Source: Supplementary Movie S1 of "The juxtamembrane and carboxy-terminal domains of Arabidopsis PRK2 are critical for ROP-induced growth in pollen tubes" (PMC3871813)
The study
Pollen tubes grow at the tip, under the control of ROP GTPases. The authors over-express the pollen receptor-like kinase AtPRK2, or altered versions of it, in Arabidopsis pollen and examine tube growth and shape, and where the protein sits in the cell.

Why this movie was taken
It accompanies the basic description of tubes over-expressing full-length AtPRK2. The protein is fused to GFP (green) and driven by the pollen-specific LAT52 promoter; plants are in the quartet1-2 background and pollen is germinated in vitro. A single panel shows one tube, with the pollen grain at the left edge and the tube tip at the right. There are 20 frames; the frame interval is not given and no clock is printed. The caption gives the scale bar as 20 µm, though the size of the grain and tube makes this uncertain.

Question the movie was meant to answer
Where is AtPRK2-GFP in the tube, does its distribution change over time, and what shape is the tube?

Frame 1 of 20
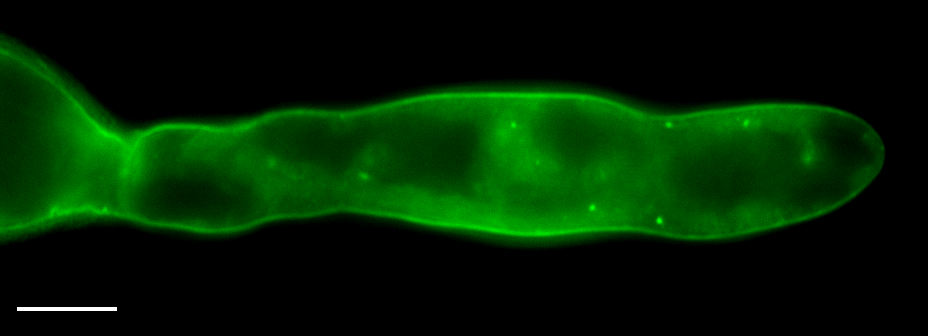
The pollen tube has put AtPRK2-GFP along its plasma membrane and has swollen and narrowed by turns as it grew, which suggests imperfect control of polarity. A pollen tube is a single cell that normally elongates only at its apex. Active ROP GTPase in the apical membrane organises actin, calcium and exocytosis, so vesicles deliver membrane and wall material there while the shank stays a stiff cylinder. In other work, PRK-family receptor kinases bind RopGEFs, which activate ROP; excess AtPRK2 could therefore widen the active ROP domain and the growth zone. The movie tests where the overexpressed receptor sits and whether that changes as the cell lives.

Here the receptor outlines the shank continuously and reaches the apex, where its signal is thinner and weaker rather than forming a bright cap. The tube is broad relative to the visible part of the grain, with several bulges, probably a record of past fluctuations in growth width. Inside, diffuse signal fills cytoplasm around dark regions, probably vacuoles, and scattered puncta are likely Golgi, trans-Golgi or endosomal compartments carrying receptor to or from the membrane. One frame cannot show whether the tip is still growing or the puncta are moving.

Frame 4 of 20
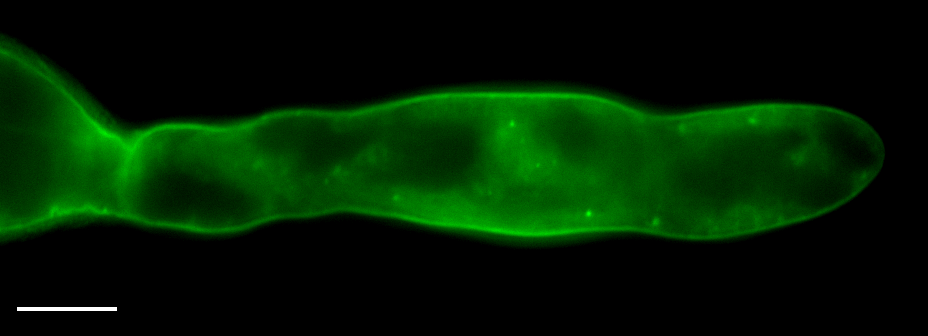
The tube keeps moving its receptor-bearing compartments while its outline stays put, so over this interval it carries on internal transport without measurable tip growth. The apex does not advance and the bulges keep their shape, but the frame interval is unknown, so slow growth or a pause cannot be told from arrest.

Puncta move independently: one in the older half of the tube shifts toward the grain and then fades, one near the apex moves back from the tip before blurring, and two along one flank creep tipward. Others barely move. Such mixed behaviour suits organelles intermittently carried by myosin on actin, and the fading probably means they leave the focal plane. A coherent reverse-fountain flow, tipward at the cortex and back through the centre, is not established, since puncta on the opposite flank drift slightly grainward.

AtPRK2-GFP stays on the plasma membrane, with no apical enrichment. The apical membrane instead loses about a third of its signal while the membrane flanking it loses 12–17%, so the tip may be losing receptor or nearby receptor-bearing vesicles; uneven fading of dim signal could add to the difference.

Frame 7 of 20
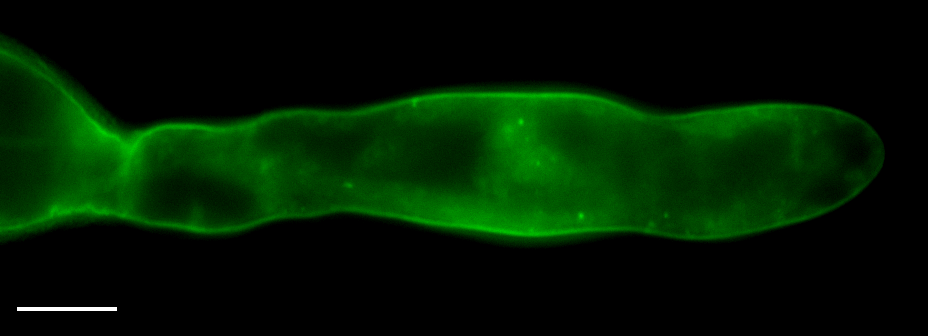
The tube is still moving its internal compartments without extending, and organelles in the same cytoplasm now differ sharply in speed. In the older half, a receptor-bearing punctum, probably one that had been nearly still, sets off grainward and covers about ten times as much distance per frame as its slow neighbours. Its streak-like shape fits blur during a run. This stop-and-go movement probably reflects myosin engaging an actin cable, whereas the slow puncta may be loosely tethered or carried by weak flow. One of these drifts steadily tipward in the central cytoplasm and another grainward near the opposite flank, so a reverse fountain remains unproven. Other puncta fade or appear near the cortex, probably by crossing the focal plane; fusion with the membrane cannot be inferred.

The apex stays fixed, and a dark, probably vacuolar region persists just behind it. Growing tubes normally pack vesicles there, so this favours a pause or arrest. AtPRK2-GFP remains along the membrane without building an apical cap.

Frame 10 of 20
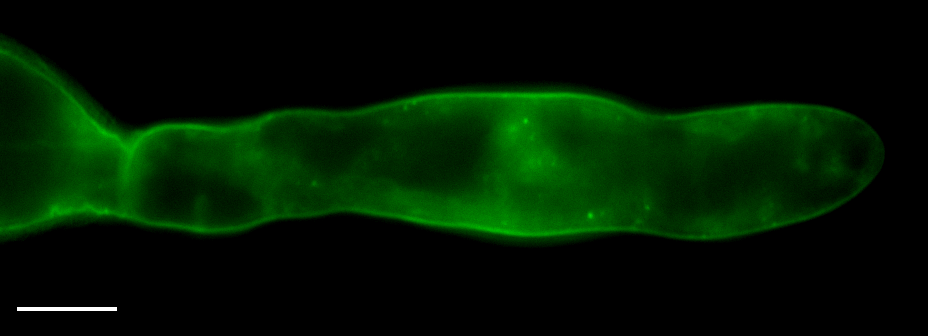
The tube keeps carrying receptor-bearing compartments without extending, and its transport now runs both ways along a single flank. Ahead of the widest bulge, one bright punctum creeps tipward after a pause while its neighbour moves steadily grainward and slightly inward, so their gap shrinks by about a third. Uniform bulk flow would not make them converge; they may follow separate actin cables of opposite polarity, although local eddies could do the same. This further weakens the case for a simple reverse fountain in this tube.

The grainward runner in the older half slows, its first step nearly twice as long as the next two, consistent with intermittent motor engagement or less directly aligned tracks. Nearer the grain, a finger of cytoplasm rising from one flank lengthens across the dark basal space, probably a transvacuolar strand extending or entering the focal plane. Behind the apex, another thin strand drifts slightly tipward, faint patches appear, and the dark space at the tip shrinks by about a third as cytoplasm moves in behind it. The apex does not advance, so this remodelling has not restored visible growth. AtPRK2-GFP's distribution along the plasma membrane is unchanged.

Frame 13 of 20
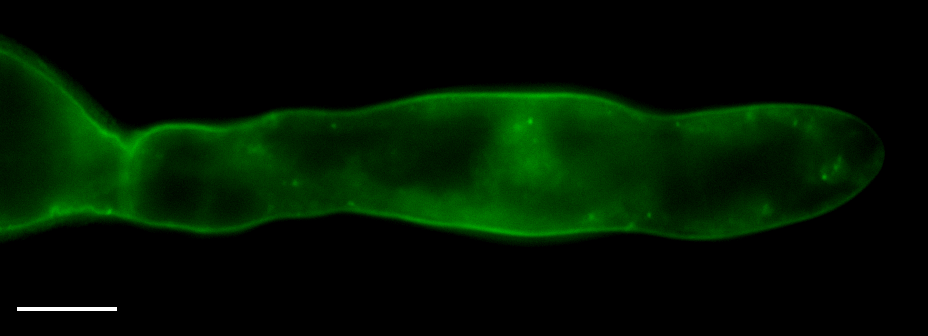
Receptor-bearing compartments gather in focus behind the apex, yet the tube still does not extend. A diffuse patch there sharpens over successive frames into several bright puncta, with others near the adjacent cortex. These are probably trans-Golgi or endosomal bodies carried into the focal plane; receptor delivery to the membrane is not shown. The dark region at the extreme tip persists, and AtPRK2-GFP forms no apical cap.

In the older half, a second runner moves grainward along the opposite flank, more than twice as fast as the first, which now keeps a slow, even pace. Both flanks thus carry grainward traffic here. In the central cytoplasm, by contrast, the bright punctum and its neighbours drift slowly tipward together, better explained by weak local flow than by independent motors.

The converging pair ahead of the widest bulge did not keep closing: the larger punctum stalls and dims, while its neighbour stops, then turns tipward and toward the cortex. Brief reversals suit switching between tracks or eddies.

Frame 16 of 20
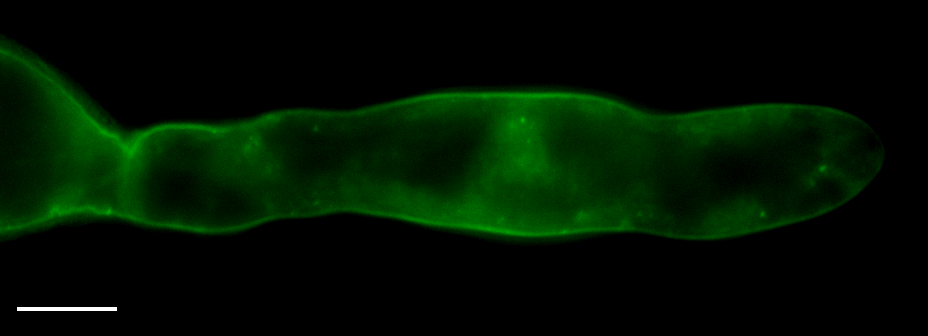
The tube's cytoplasm now moves mostly toward the grain, on both flanks and in the centre, while its wall and apex stay fixed. In the widest bulge, the central bright punctum reverses its earlier tipward drift and slides grainward with two fainter neighbours, keeping their spacing. The pair ahead of the bulge also drifts grainward, the larger member blurring. This shared movement points to bulk flow, perhaps with a vacuole shifting: the tipward edge of the central cytoplasm sharpens against a darker region. Any return flow must lie out of plane, so a simple reverse fountain still does not fit.

Individual transport persists. In the older half, one punctum slows with each step while another on the opposite flank holds a steady, faster pace, consistent with separate motor-driven runs.

Behind the apex, the puncta retreat and become fewer in focus, yet diffuse cytoplasm spreads into the dark space at the tip, which shrinks by more than a third, while a new dark space opens along one shoulder. Vacuoles are probably rearranging there. AtPRK2-GFP forms no apical cap: the apical membrane loses about a third of its remaining signal in this interval, against about a tenth on the shank. Dimming is now substantial, with the shank down by a third since the start, so bleaching probably contributes, but the apex fades faster than comparably dim signal elsewhere.

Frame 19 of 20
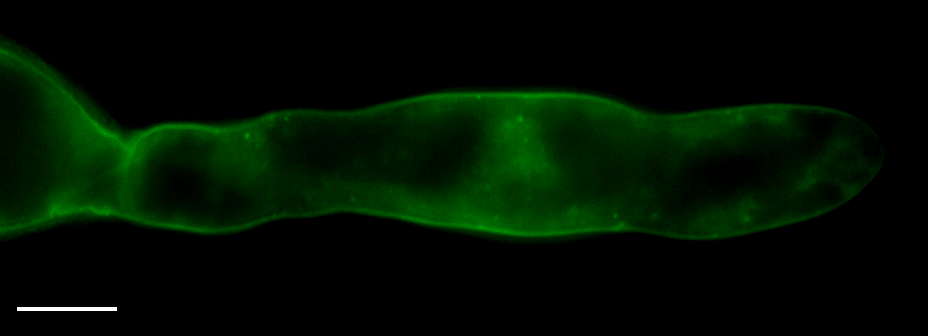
The tube's shared grainward drift breaks up, so organelles again move separately while the apex stays fixed. The central punctum and its companion take one small grainward step, then almost stop, and the cytoplasmic edge beside them holds. Any bulk flow or vacuole shift here has waned.

Along the flank ahead of the bulge, a small punctum travels grainward about three times faster than a larger patch before it, then slows as it nears the cortex and sharpens. A brighter body pressed against the membrane barely moves, so it is probably tethered. In the older half, a bright punctum heading grainward turns toward the cortex, then tipward, perhaps switching actin cables or following an eddy, while others on both flanks keep going grainward; one such turn does not make a reverse fountain.

Behind the apex, the puncta fade into a diffuse meshwork, likely by leaving focus, and the dark, probably vacuolar space along the shoulder about doubles. AtPRK2-GFP still lines the shank, without an apical cap, but the apical membrane loses over a third of its remaining signal, more than the flanks beside it. Bleaching alone would not explain that difference; receptor loss, or a vacuole displacing receptor-bearing cytoplasm near the tip, could.

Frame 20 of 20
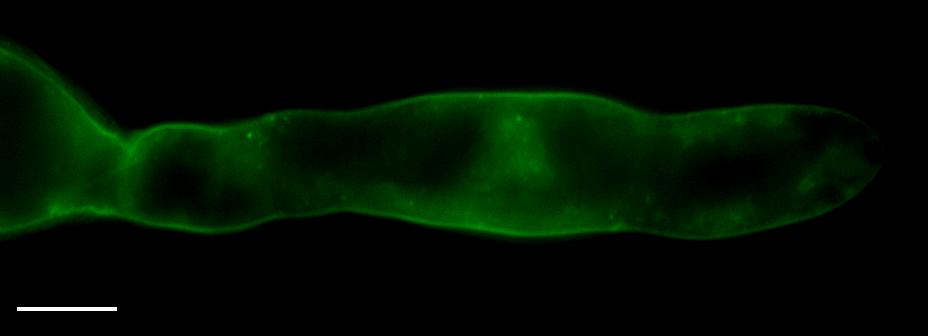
The tube ends the movie with internal transport still running and no extension, but its tip has changed: a rounded dark space, probably a vacuole, now lies against the apical membrane, where AtPRK2-GFP signal halves in one step and almost disappears. The flanks dim only slightly over the same step, so bleaching alone does not account for it. The vacuole may have displaced receptor-bearing cytoplasm, or the membrane may have lost receptor. The shank membrane remains labelled and the bulges have not moved. The central punctum and its companion barely shift, so the flow that carried them has not resumed.

Along the flank ahead of the bulge, the small punctum continues grainward and toward the cortex. The body against the membrane now slides grainward almost as far, so it is less firmly tethered than I suggested. In the older half, more puncta come into focus near the cortex.

The movie thus shows a stable shank pool, a fading apical pool and mobile internal compartments. The bulges fit widened growth from excess receptor, but neither ROP activity nor the bulges' formation is shown.

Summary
A pollen tube elongates when apical ROP signalling, actin and exocytosis deliver membrane and wall material to one small patch. In other work, PRK receptors engage ROP activators, whose misregulation swells tubes [PMC12043234], so excess AtPRK2 could widen that patch. Here the tube extends no measurable distance: the apex stays within 1% of the tube's width while its edge is bright enough to place (to frame 15), and the flanks and bulges hold to frame 20. The frame interval is unknown, so pause, arrest and very slow growth cannot be separated.

Inside, the cell still transports receptor-bearing compartments. Individual puncta creep or run along both flanks through frames 4 to 13, probably carried by myosin on actin. Around frame 16 much of the cytoplasm drifts grainward together, suggesting bulk flow, and by frames 19 and 20 movement is mostly individual again. Behind the apex, puncta come into focus by frame 13, retreat by 16 and give way to a diffuse meshwork by 20, while dark, probably vacuolar spaces shrink, open and shift. No complete reverse fountain appears. The shank membrane dims by about 43%, probably from bleaching; the apical membrane dims by about 90%.

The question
AtPRK2-GFP lies mainly along the plasma membrane, with weaker diffuse cytoplasmic signal and mobile puncta; it forms no apical cap (all frames, clearest in 1). The shank pattern is stable, but signal at the apical membrane falls faster than on the flanks, most clearly after frame 13, and nearly vanishes at 20. The internal compartments redistribute (compare 1, 7, 13, 16 and 20). The tube is broad relative to the visible grain, with successive bulges and constrictions, and ends in a tapered, rounded apex.

The movie answers location and shape clearly for this focal plane, but change over time only partly, because the interval is unknown, the signal dims and the tube does not grow. One tube without a control cannot show that AtPRK2 caused the shape.

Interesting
1. The apical membrane starts with about a third of the shank's signal and ends with about a twentieth. Receptor may be lost or no longer delivered there, or a vacuole may displace receptor-bearing cytoplasm next to it; focus and uneven fading of dim signal could exaggerate the fall. The decline is fairly certain, its cause is not. Image z-stacks of growing and stopped tubes with a neutral membrane marker, and photobleach apex and shank.

2. The space behind the apex, where growing tubes pack vesicles, is repeatedly remodelled. A dark, probably vacuolar region shrinks as cytoplasm fills the tip by frame 16, then new dark spaces open along one shoulder and, by 20, against the apex. Vacuole invasion could cause arrest or follow it; confidence is moderate that a normal vesicle zone is missing, low about order. Film tonoplast and actin markers from active growth through arrest.

3. A curved signal crosses the tube where it leaves the grain, unchanged throughout. It could be cytoplasm or tonoplast bordering a vacuole, or membrane beside a callose plug, which might isolate the tube from the grain. In wild type the first plug forms about 50 µm from the grain [PMC8062503], which makes a plug at the exit less likely. Confidence in any identity is low. Aniline blue would reveal callose, and a tonoplast marker or photoactivated cytosolic dye would test the barrier.

